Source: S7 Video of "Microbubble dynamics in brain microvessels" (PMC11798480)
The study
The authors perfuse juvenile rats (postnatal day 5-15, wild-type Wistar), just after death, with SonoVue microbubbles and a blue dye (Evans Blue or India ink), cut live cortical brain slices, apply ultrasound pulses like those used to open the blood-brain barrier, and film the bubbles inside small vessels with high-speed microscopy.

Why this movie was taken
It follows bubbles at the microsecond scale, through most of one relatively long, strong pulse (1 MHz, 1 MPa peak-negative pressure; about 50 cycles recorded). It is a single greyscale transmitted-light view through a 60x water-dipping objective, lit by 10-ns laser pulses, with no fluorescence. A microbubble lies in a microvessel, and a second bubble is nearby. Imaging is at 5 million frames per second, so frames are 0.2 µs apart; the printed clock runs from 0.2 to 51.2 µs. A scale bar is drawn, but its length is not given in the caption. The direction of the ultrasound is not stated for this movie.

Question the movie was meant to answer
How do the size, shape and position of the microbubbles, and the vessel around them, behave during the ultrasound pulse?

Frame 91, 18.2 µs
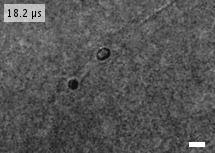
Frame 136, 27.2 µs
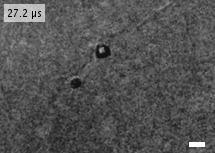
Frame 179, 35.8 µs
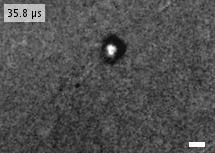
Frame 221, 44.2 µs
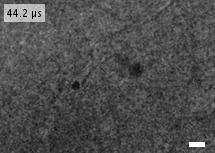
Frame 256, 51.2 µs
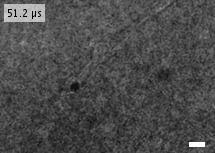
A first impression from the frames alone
One bubble leaves its microvessel sideways within a single pulse and keeps pulsating in the tissue. Seen: the partner overlaps the vessel line until about 35 µs. It is then displaced across it and ends several scale bars from its start, still expanding and collapsing with the sound. The companion in apparently the same vessel stays. Inference: the gas crossed the endothelium and basement membrane and entered neuropil, which would be a direct mechanical route to barrier injury. No breach is resolved, and an unseen branch could mimic the escape.

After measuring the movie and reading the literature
Bubble escapes brain capillary: the paper's own result
During one ultrasound pulse, one of two gas bubbles in a tiny rat-brain vessel moved about 36 micrometres off to the side and kept pulsing while the other stayed; the authors made the movie to show this, and the hole in the vessel wall is inferred, not seen.

The first reader saw a real event, in 1 of the 2 bubbles in this movie. Both sit in one thin vessel of a rat brain slice and pulse with the sound. For about 28 µs the upper one keeps its place to within about a micrometre across the vessel. It swells from 6 to 10 µm in radius, shifts about 4 µm towards the upper left, comes back across the vessel axis at about 34 µs, breaks into lobes and travels right and down. By the end it is 35.8 µm away in projection, at a mean 2.3 m/s, still expanding to 10-11 µm radius. Its companion creeps a few micrometres and stays. Drift is below one pixel and no frames repeat.

Did it enter the tissue? That cannot be proved from this movie: no wall, basement membrane or tracer is resolved and there is no depth series. It is the likeliest reading. No paired edges appear along the exit track, while the same test picks out the visible vessel. Of five other movies, one (S6) shows a bubble leaving a dyed vessel and four (S1-S4) show no exit, but none used the same pulse. Two results count against a simple sideways exit. The first shift was mostly upward, not along the final heading. And the image blurs from about 29-34 µs even at matched size, before the sideways crossing, while the companion stays sharp. So part of the path is in depth, and a branch at another depth remains possible. My attempt to measure a lasting bulge in the wall was inconclusive.

None of the main finding is new. The movie is titled 'Microbubble extravasation on the microsecond time scale'; its legend says the bubble left, penetrated the tissue, and that a second bubble did not. The text adds vessel deformation, exit at about 35 µs and fragmentation. Fig 5C shows the frames and Fig 5D the radius. The authors also propose vessel puncture as a route to injury. A chick-membrane study reported bubbles leaving vessels in vivo, followed by red-cell leakage.

What I did not find in the paper is small: the early shift to the other side, the early blur, and the speed. They hint that the wall failed above or below, but this is one bubble. Separately, the 10 µm bar in Fig 5C disagrees by about 1.5 times with the stated pixel pitch, which Fig 5D supports.

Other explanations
1. Unseen side branch or overlapping vessel out of focus: about 0.11. Against: no paired edges in focus along the track, with a working positive control. For: the bubble is out of focus during its whole exit.
2. Bubble still inside a hugely distended lumen: about 0.02. Against: vessel lines stay in place near the companion while the bubble is 36 µm away.
3. A different bubble at another depth appearing as the first vanishes: about 0.01. Against: continuous track cycle by cycle.
4. Drift, splice or display artefact: below 0.01; the companion stays sharp and nearly still.
5. As driver rather than event: jetting, shape modes or uneven wall failure instead of primary radiation force, about 0.3. For: early excursion off the final heading; the chick-membrane authors argue radiation force is not dominant there. Against: later motion mostly left to right.

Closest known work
Nearest: PMC11798480 (source paper, opened): same movie, same event, same interpretation. Left as new: only the trajectory details in novel_case.
PMC10945333 (opened): chick membrane in vivo, 1 MHz, 5-ms pulses. Bubbles left 34% of vessels at 1 MPa to 79% at 3 MPa; bubble exit preceded 96% of red-cell leaks. Same: bubble leaves vessel. Differs: tissue, blood flow, oscillations not resolved, radiation force argued not dominant.
PMC7605868 (opened): 1-MHz radiation force pushes single bubbles reversibly into hydrogel walls; cites tunnelling in agarose (Caskey 2009) and fibrin clots (Acconcia 2013), which I did not open.

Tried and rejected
Branch along the exit track in the focal plane: not seen, with the main vessel as positive control. Drift and repeated frames: excluded. Defocus as a mere effect of bubble growth: rejected by matched-radius comparison. My earlier claim that the vessel keeps a bulge: withdrawn as a measurement; the wall-profile test was inconclusive, and only the authors' tracing in Fig 5C supports it. Gas left at the original site: the signal near (103,54) px comes from a median background that the bubble itself darkens, so not used (inference). One tracker for all movies: jumped between objects in S6 and S4, dropped for viewing by eye. Movie scale from Fig 5C: rejected, disagrees with stated pitch and Fig 5D. Dedicated agarose or clot tunnelling papers: not found in open text.

